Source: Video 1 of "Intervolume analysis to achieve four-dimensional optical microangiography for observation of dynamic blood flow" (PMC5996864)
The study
The authors build a fast optical coherence tomography system (1.6 MHz swept laser, MEMS scanner) recording about 200 volumes per second. They separate moving blood from static tissue by taking differences between successive volumes, and test this on a fluid phantom and in living mouse brain.

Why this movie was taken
It is the in vivo demonstration. Mouse cerebral cortex was imaged through a cranial window, without contrast dye, while a pulse oximeter recorded heartbeat at the left femoral artery. No treatment or genotype is given. The single panel is an en-face (top-down) projection of the 3-D angiograms. Signal is the intensity change between volumes, which reports moving blood; the colour scale is not explained, but brighter presumably means more signal. The paper describes 100 volumes, about 5 ms apart, captured in 0.5 s, with a moving average over eight. Field about 1 × 2 mm; no clock or scale bar is visible in the frames supplied, and playback is slowed.

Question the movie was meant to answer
Does the flow signal in different cortical vessels vary over time, and if so, where and how?

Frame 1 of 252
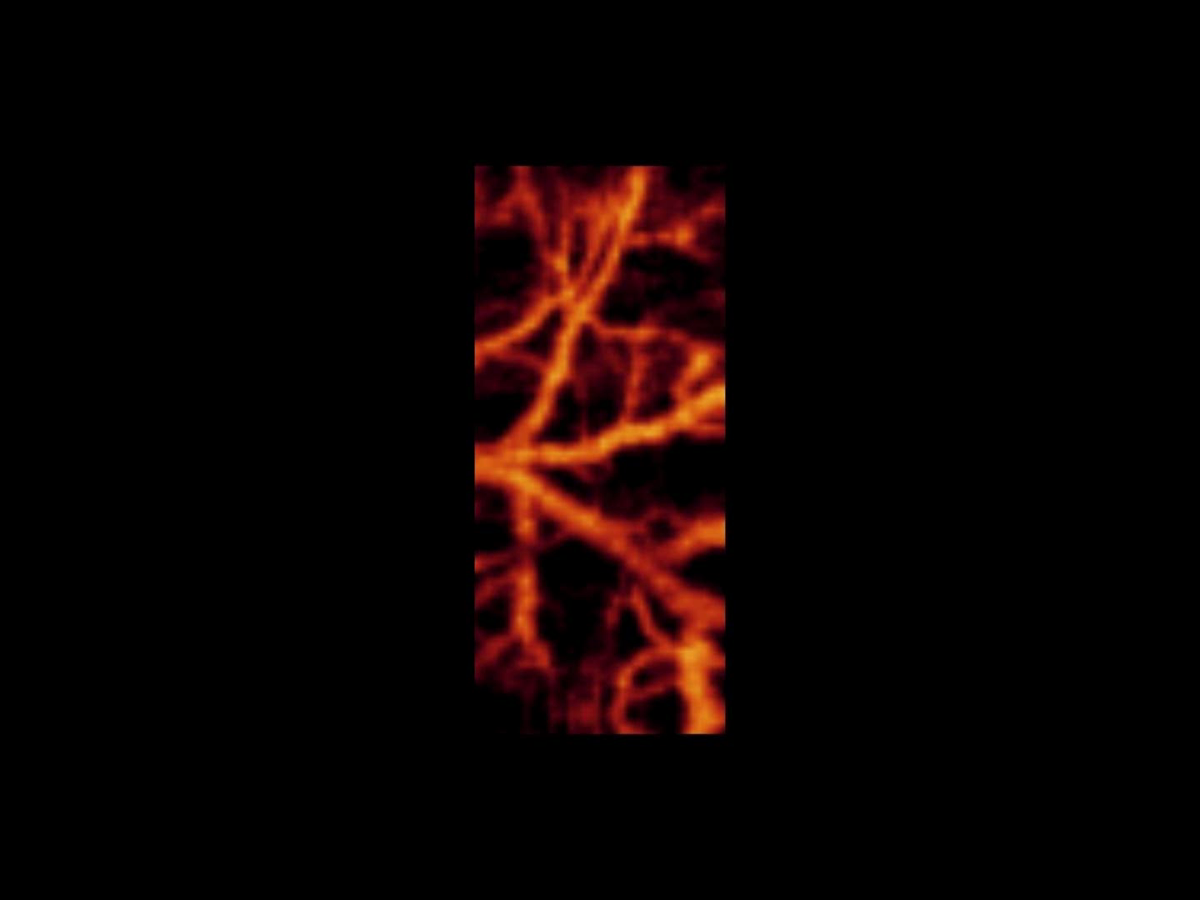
Red blood cells are streaming through the surface vessels of a living mouse cortex, and their movement makes the contrast: as cells pass, they change the light scattered from each point between volumes, while still tissue cancels out. In the cortex generally, pial arteries feed arterioles that dive into the tissue, capillaries exchange oxygen and glucose with neurons and glia, and venules return blood to surface veins. Each heartbeat sends a pressure wave into the arteries. In awake mice it is largely damped before the cortical venules, but under anaesthesia venular flow pulses too, though less than arteriolar flow (PMC9191662). At typical mouse heart rates, half a second spans only a few beats, so the experiment asks whether flow signal fluctuates within a beat, and in which vessels.

Here the network is well perfused. Broad trunks meet near one edge of the field, thinner branches link them, and a bundle of slender vessels joins one trunk in the close-up. A compact bright spot at the end of a side branch is probably where a vessel turns into or out of the cortex. The dark areas between are not necessarily bloodless: in the retina, some capillaries missed at a 4.3 ms repeat time appear at longer ones (PMC9560536), and slow capillaries may go undetected here at 5 ms. One frame cannot separate arteries from veins, and brightness is not a direct measure of speed.

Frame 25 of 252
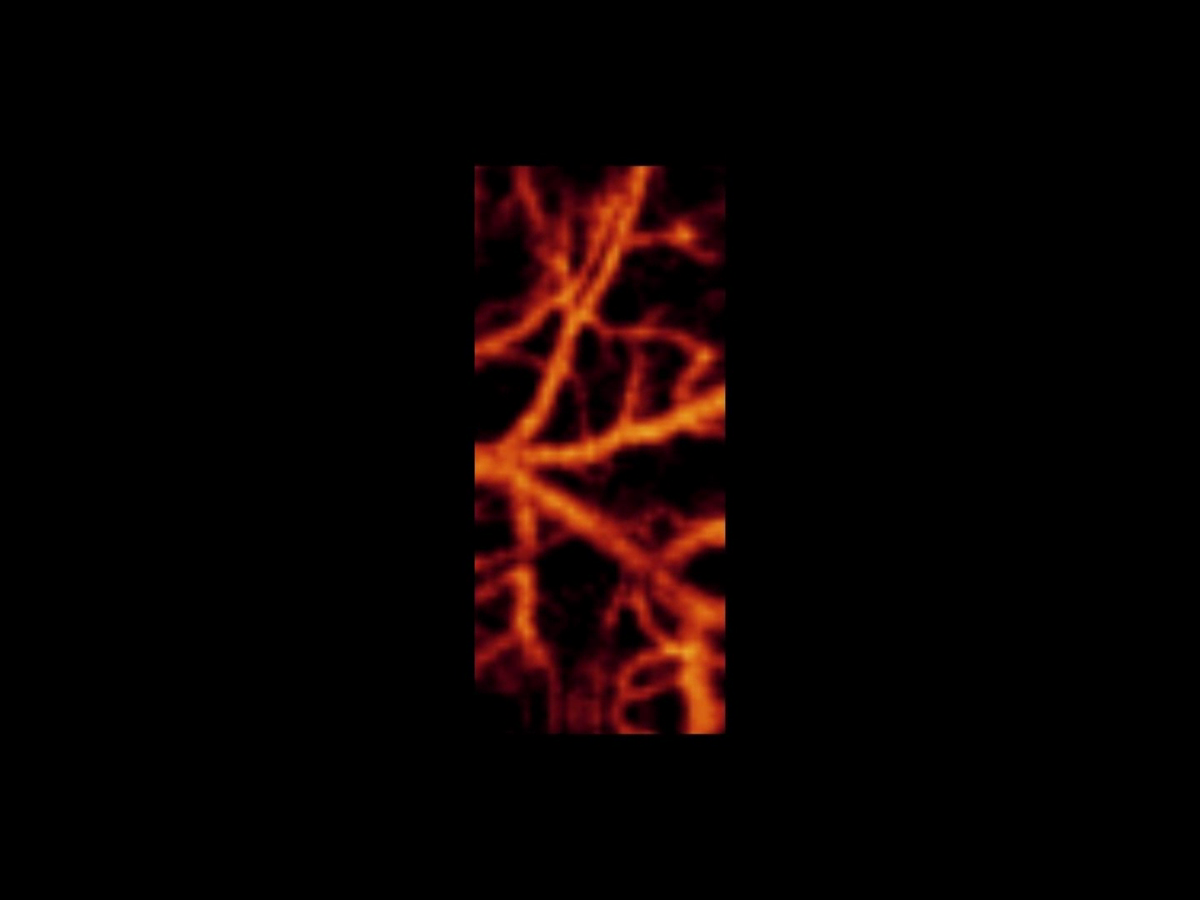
The large surface vessels keep carrying moving blood, while the weak signal between them drops in the last two of the five angiograms shown. Each angiogram is held for six frames, and the third is the same image as the first, so the early flicker is not a change in blood flow. The haze then falls by about a quarter overall. It more than halves in the territory enclosed by the hooked branch and the lower trunk, and thins beside the bundle of slender vessels and around the side branch that ends in a bright spot. Thin connecting branches weaken with it, the straighter one by about a third along its upper half, but keep their routes, so no vessel has closed or opened.

Capillary flow weakening between pressure pulses could lower that haze. However, it fades at separate levels of the field while tissue at the levels between hardly changes, and the trunks stay bright, so I think a small disturbance ending is at least as likely: slight movement of the brain or the scan makes static tissue cancel less completely between volumes. The apparent narrowing of branches could come from the same loss rather than from vessel constriction. With averaging over eight volumes, and without the heartbeat trace here, this drop cannot be assigned to a cardiac phase.

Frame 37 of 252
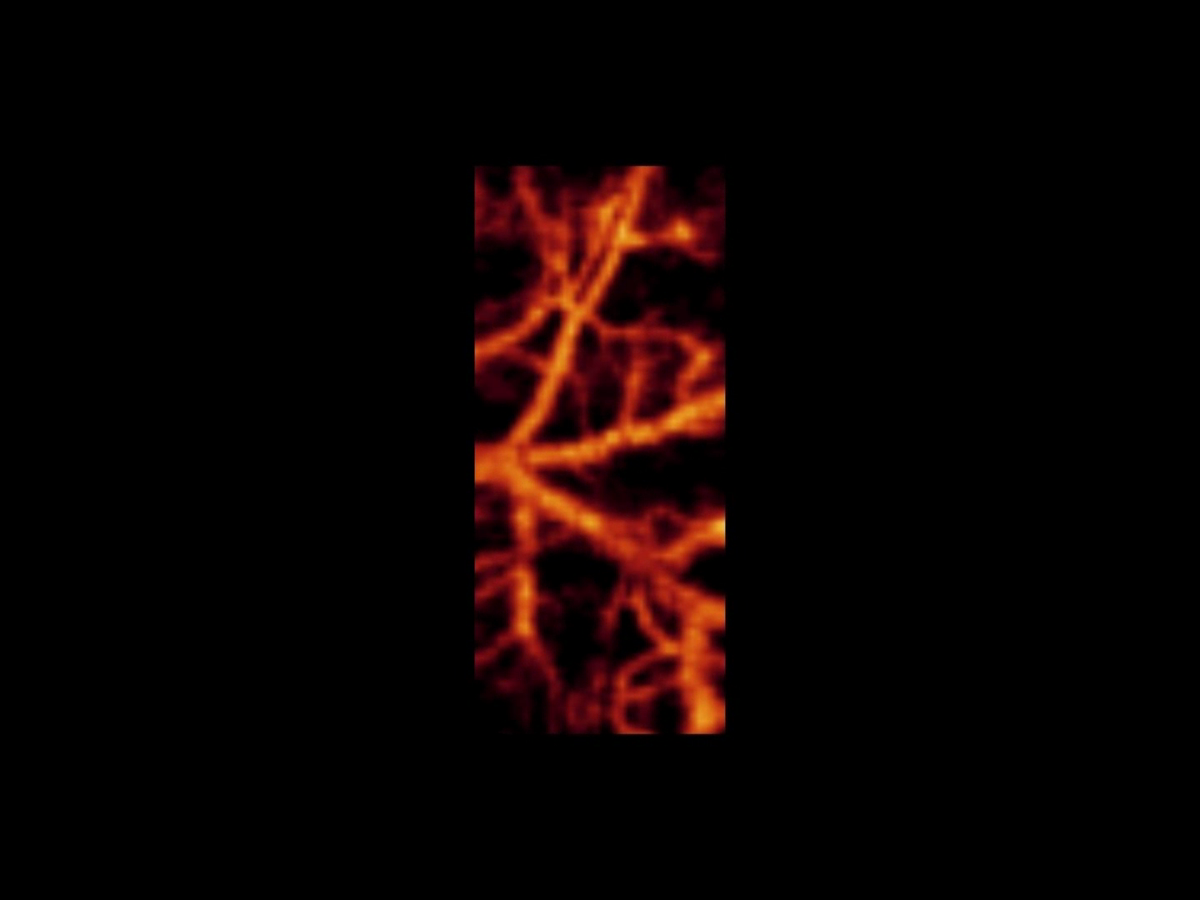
Blood keeps moving through every large vessel, but its signal now changes unevenly from one segment to the next. The fork where the bright-tipped side branch leaves its trunk strengthens by about 40% over the two new angiograms, and the trunk beside the vessel bundle gains more modestly. The hooked branch's bend also brightens, while the point where the arched branches meet their trunk weakens by about a sixth. The lower trunk at the straighter branch's junction dips, then largely recovers.

Changes in opposite directions do not by themselves exclude movement, because the disturbance differs by level: haze rises across the field at the level of the fork and falls at the level of the arches. At the fork's own level, however, one limb of the bundle barely changes, so part of that gain is local. It is also unlikely to be a pulse front seen travelling: arterial pressure waves generally move at around a metre per second or faster, crossing this field within about one volume. More probably, red-cell number, orientation and speed vary where streams divide or join, with residual speckle and movement adding to the unevenness.

Signal between the hooked branch and the lower trunk doubles, so the earlier haze loss was not sustained. The routes persist, with no evidence of vessel recruitment.

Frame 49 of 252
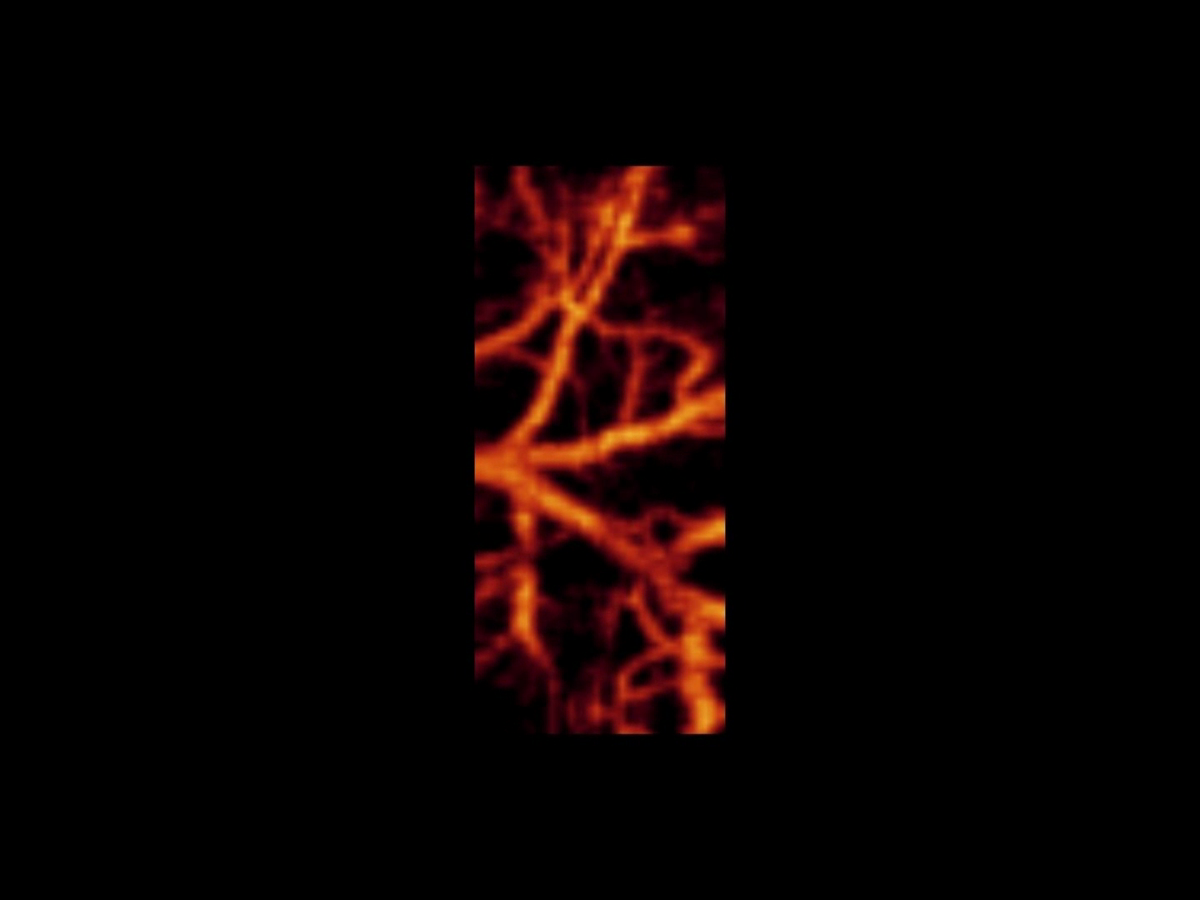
The cortical network stays perfused along the same routes, while the flow signal shifts locally within vessels. The clearest gain is in the lower trunk beside the straighter branch's junction, which rises by about a quarter while the end of that branch feeding into or out of it weakens. Haze at the trunk's own level is nearly flat, so more red cells, or a change in their speed or direction where the streams meet, is a reasonable reading, though speckle could do the same. In the hooked connecting branch, the bright patch at the bend fades while the limb toward the lower trunk gains slightly. The point where the vessel bundle converges strengthens a little, and the bright-tipped side branch loses some of its earlier gain; haze at the levels of the bend and of that branch falls too, so part of those losses may not be blood. The patch at the bend is too blurred by the eight-volume average to follow as a group of cells.

Haze around the connecting branches falls again, in two similar steps, sharpening their outlines without evidence of constriction. If the 100 volumes are spread evenly over the movie, the two haze losses lie roughly 50 ms apart, shorter than a typical mouse heartbeat. That weakens a simple once-per-beat capillary explanation; small tissue or scan motion and residual noise remain plausible.

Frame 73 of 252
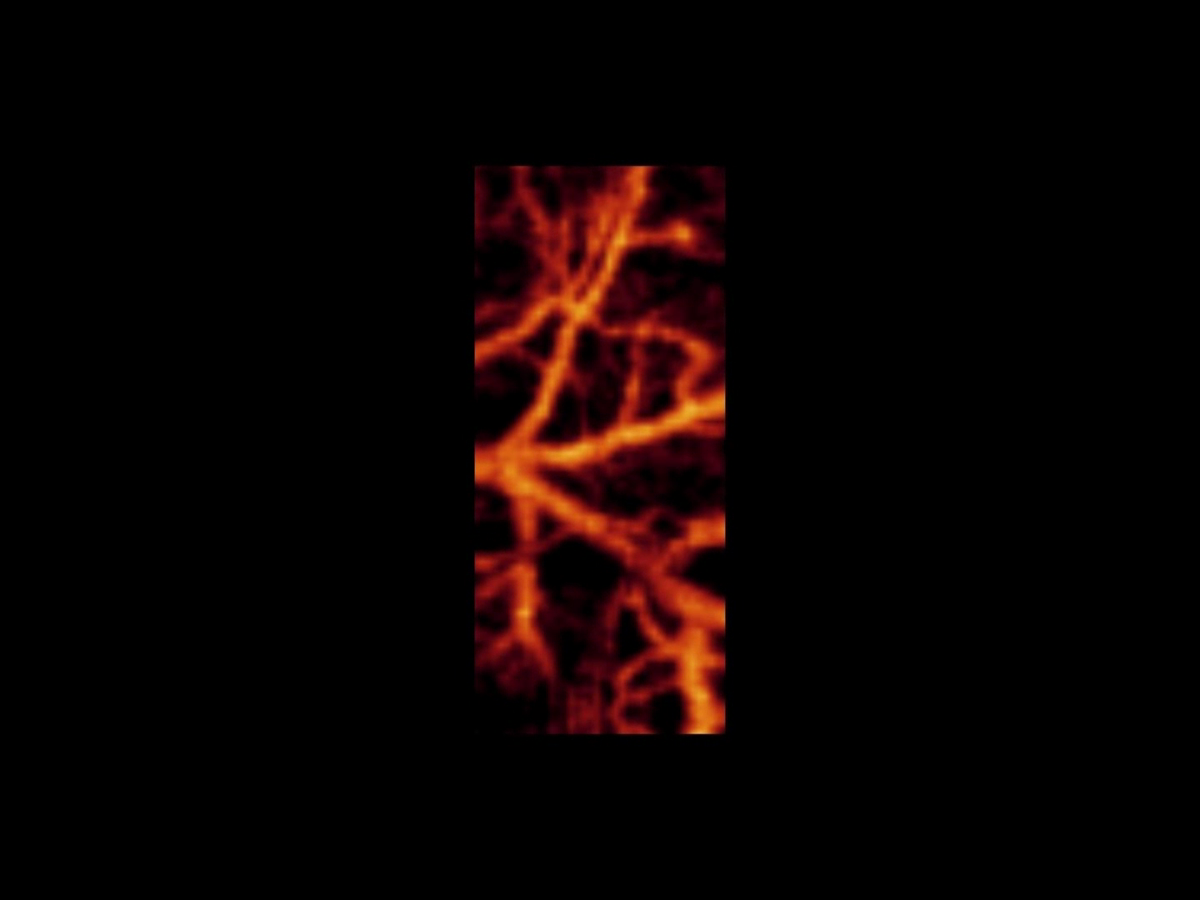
The cortex stays perfused along the same routes, but red-cell signal redistributes again within individual vessels. On the hooked connecting branch, the point where the straighter branch leaves strengthens late into a distinct bright spot. Streams divide or merge there, so red-cell number and direction probably vary, though speckle could contribute. The convergence of the vessel bundle peaks mid-interval and then eases. The tip of the bright-ended side branch becomes more intense and compact while its stalk stays weaker, which fits a vessel turning steeply into or out of the cortex but does not reveal flow direction.

Faint haze returns between vessels on both sides of the lower trunk, while parts of the large trunks dim. A shared pulse surge would not readily explain that combination; small tissue motion or noise remains more plausible than capillary recruitment. If timing is uniform, this interval lasts about 48 ms, slightly longer than the averaging window, so the persistent routes are confirmed by largely fresh data.

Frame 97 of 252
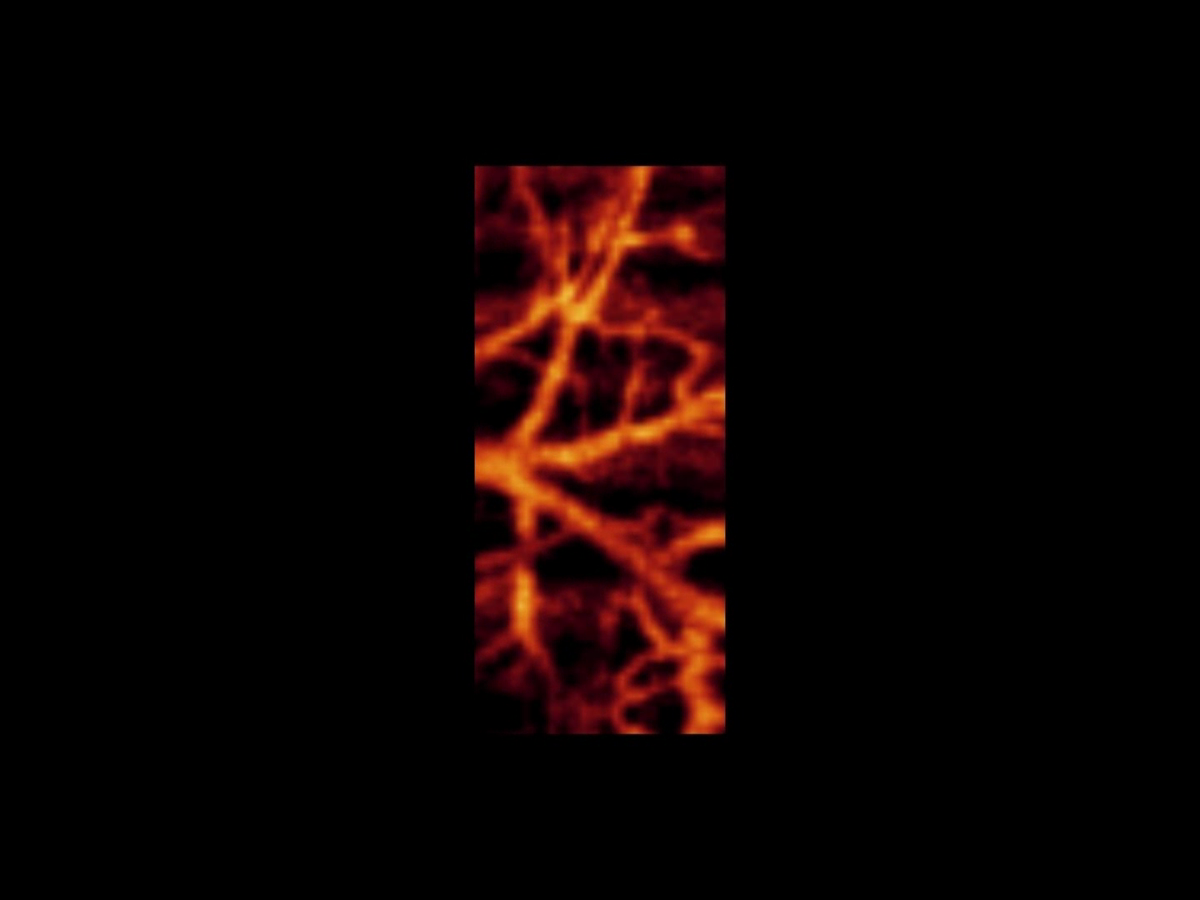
The cortical vessels stay perfused along the same routes, but most of the late rise in signal between them is unlikely to be capillaries filling. Haze builds unevenly, then jumps at the end, in bands that span the field and cross unrelated vascular territories, with dark strips between them. Capillary recruitment should follow the branching of the supplying vessels. Similar full-width lines in skin angiograms come from bulk tissue motion (PMC7490763), so slight brain movement fits. But several bands lie within one volume, roughly half a millimetre apart; if they follow the fast scan lines, they recur about every millisecond, far too quickly for heartbeat or breathing. Vibration or scan instability fits equally well.

Within vessels, red-cell signal still redistributes locally. The hooked branch weakens at its bend and lower limb, but not overall along its upper limb. Its bright branch point fades by mid-interval and returns by the end, so the earlier gain was neither lasting nor simply lost. Its junction with the lower trunk dims slightly, while the vessel bundle's convergence brightens late, at a level where haze nearly doubles. A short segment of the descending vessel below the trunk fork strengthens early and stays strong, before the late haze jump at its level. Local red-cell passage may contribute there, but the late gains are less reliable as evidence of faster flow.

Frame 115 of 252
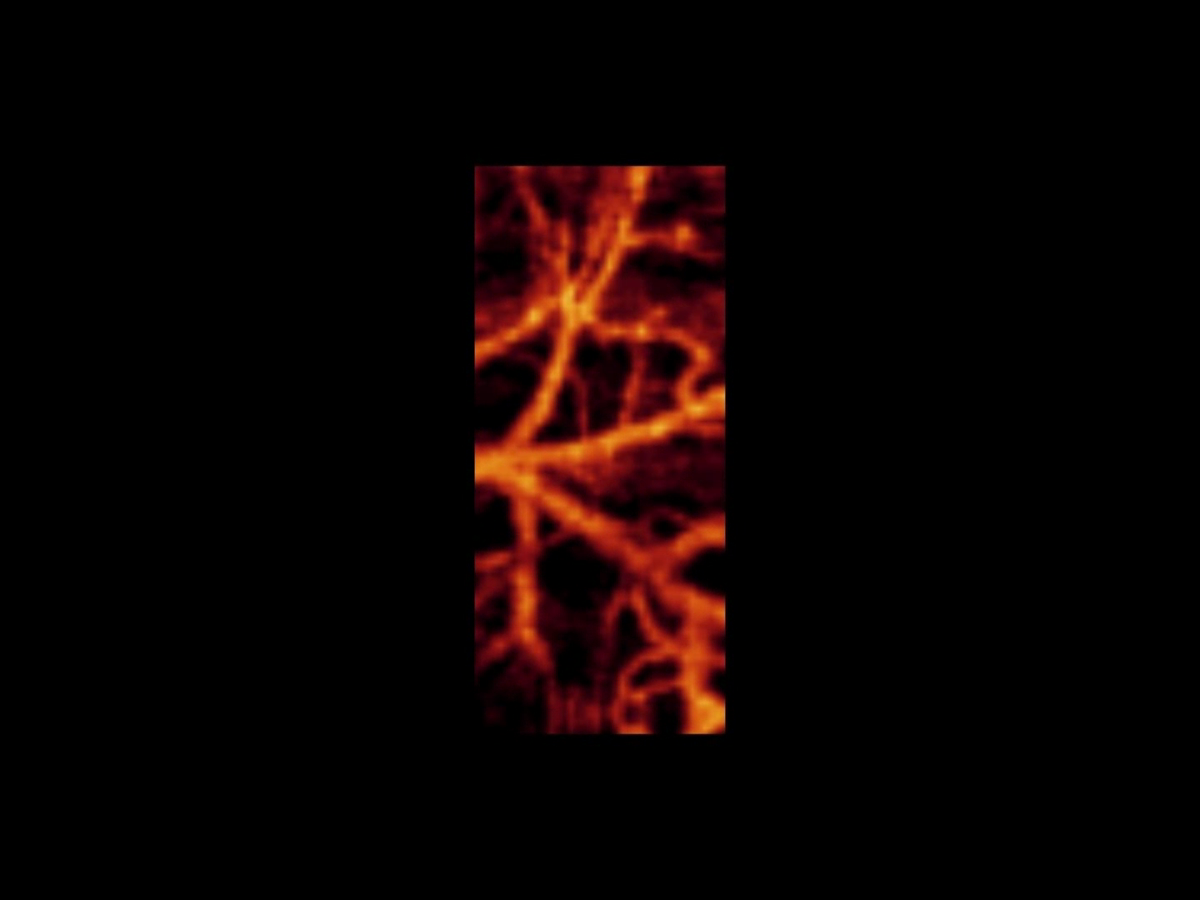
The cortex stays perfused while excess signal clears from one level of the tissue and strengthens at another, so the disturbance shifts rather than ends. Haze drops sharply mid-interval in the capillary territory between the descending vessel and the small arched branch beside the large trunk. That patch becomes mostly dark and the arch's two limbs stand out. Over the same time haze rises by about 40% below the lower trunk and persists beyond the hooked branch. If timing is even, this takes about 36 ms, close to the eight-volume average, so one disturbance leaving the average and another entering could produce it; a fall in capillary flow is possible but unnecessary.

The strong segment of the descending vessel dims by nearly a fifth alongside the neighbouring haze, so its gain was temporary and probably included motion as well as red-cell passage. The hooked branch brightens along its upper limb and bend, but haze at the upper limb's level rises too, so this is not clean evidence of more red cells. A thin link to the lower trunk becomes continuous with only a slight rise in haze around it, which points more to local red-cell passage or speckle.

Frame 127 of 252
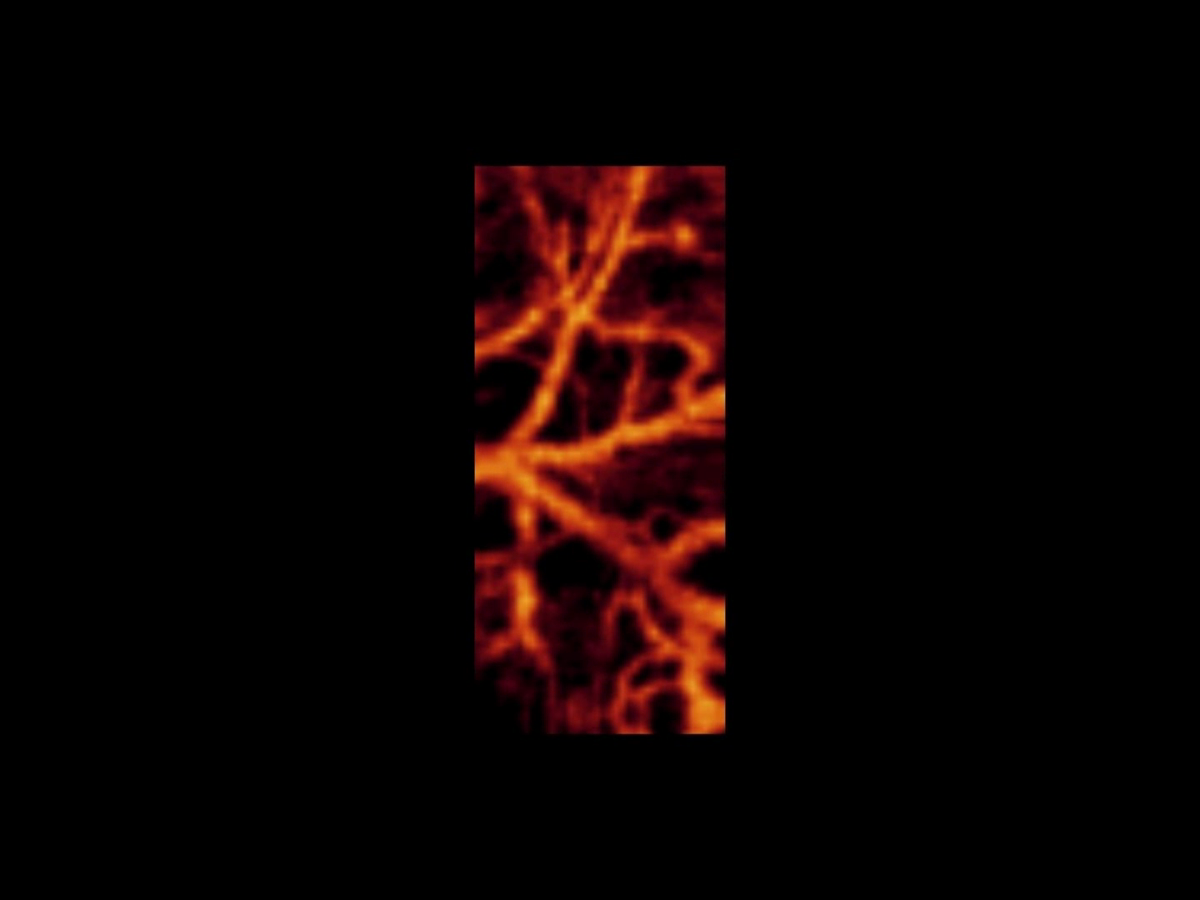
The cortical vessels keep carrying blood along the same routes, and the bundle separates into its individual vessels as excess signal around it clears. Haze first rises a little further, then falls in the second half, and the broad bright patch where the bundle converges shrinks toward the trunk. Fading tissue or scan motion probably explains much of this, because haze below the lower trunk thins in the same step. The bright limb on one side of the convergence weakens by about a fifth, more than the limb beside it, so local red-cell passage or speckle probably contributes.

The thin link to the lower trunk fades again, so its continuity was brief; flow may simply have fallen below detection. The descending vessel's short segment regains about a tenth of its signal while the stretch just above it dims by a quarter. Haze at the segment's level rises by more than a quarter, so this gain may again include motion; the dimming above it comes with little change in haze and is more likely local. If timing is even, about 24 ms has passed, less than the averaging window, so these changes cannot be timed within a heartbeat.

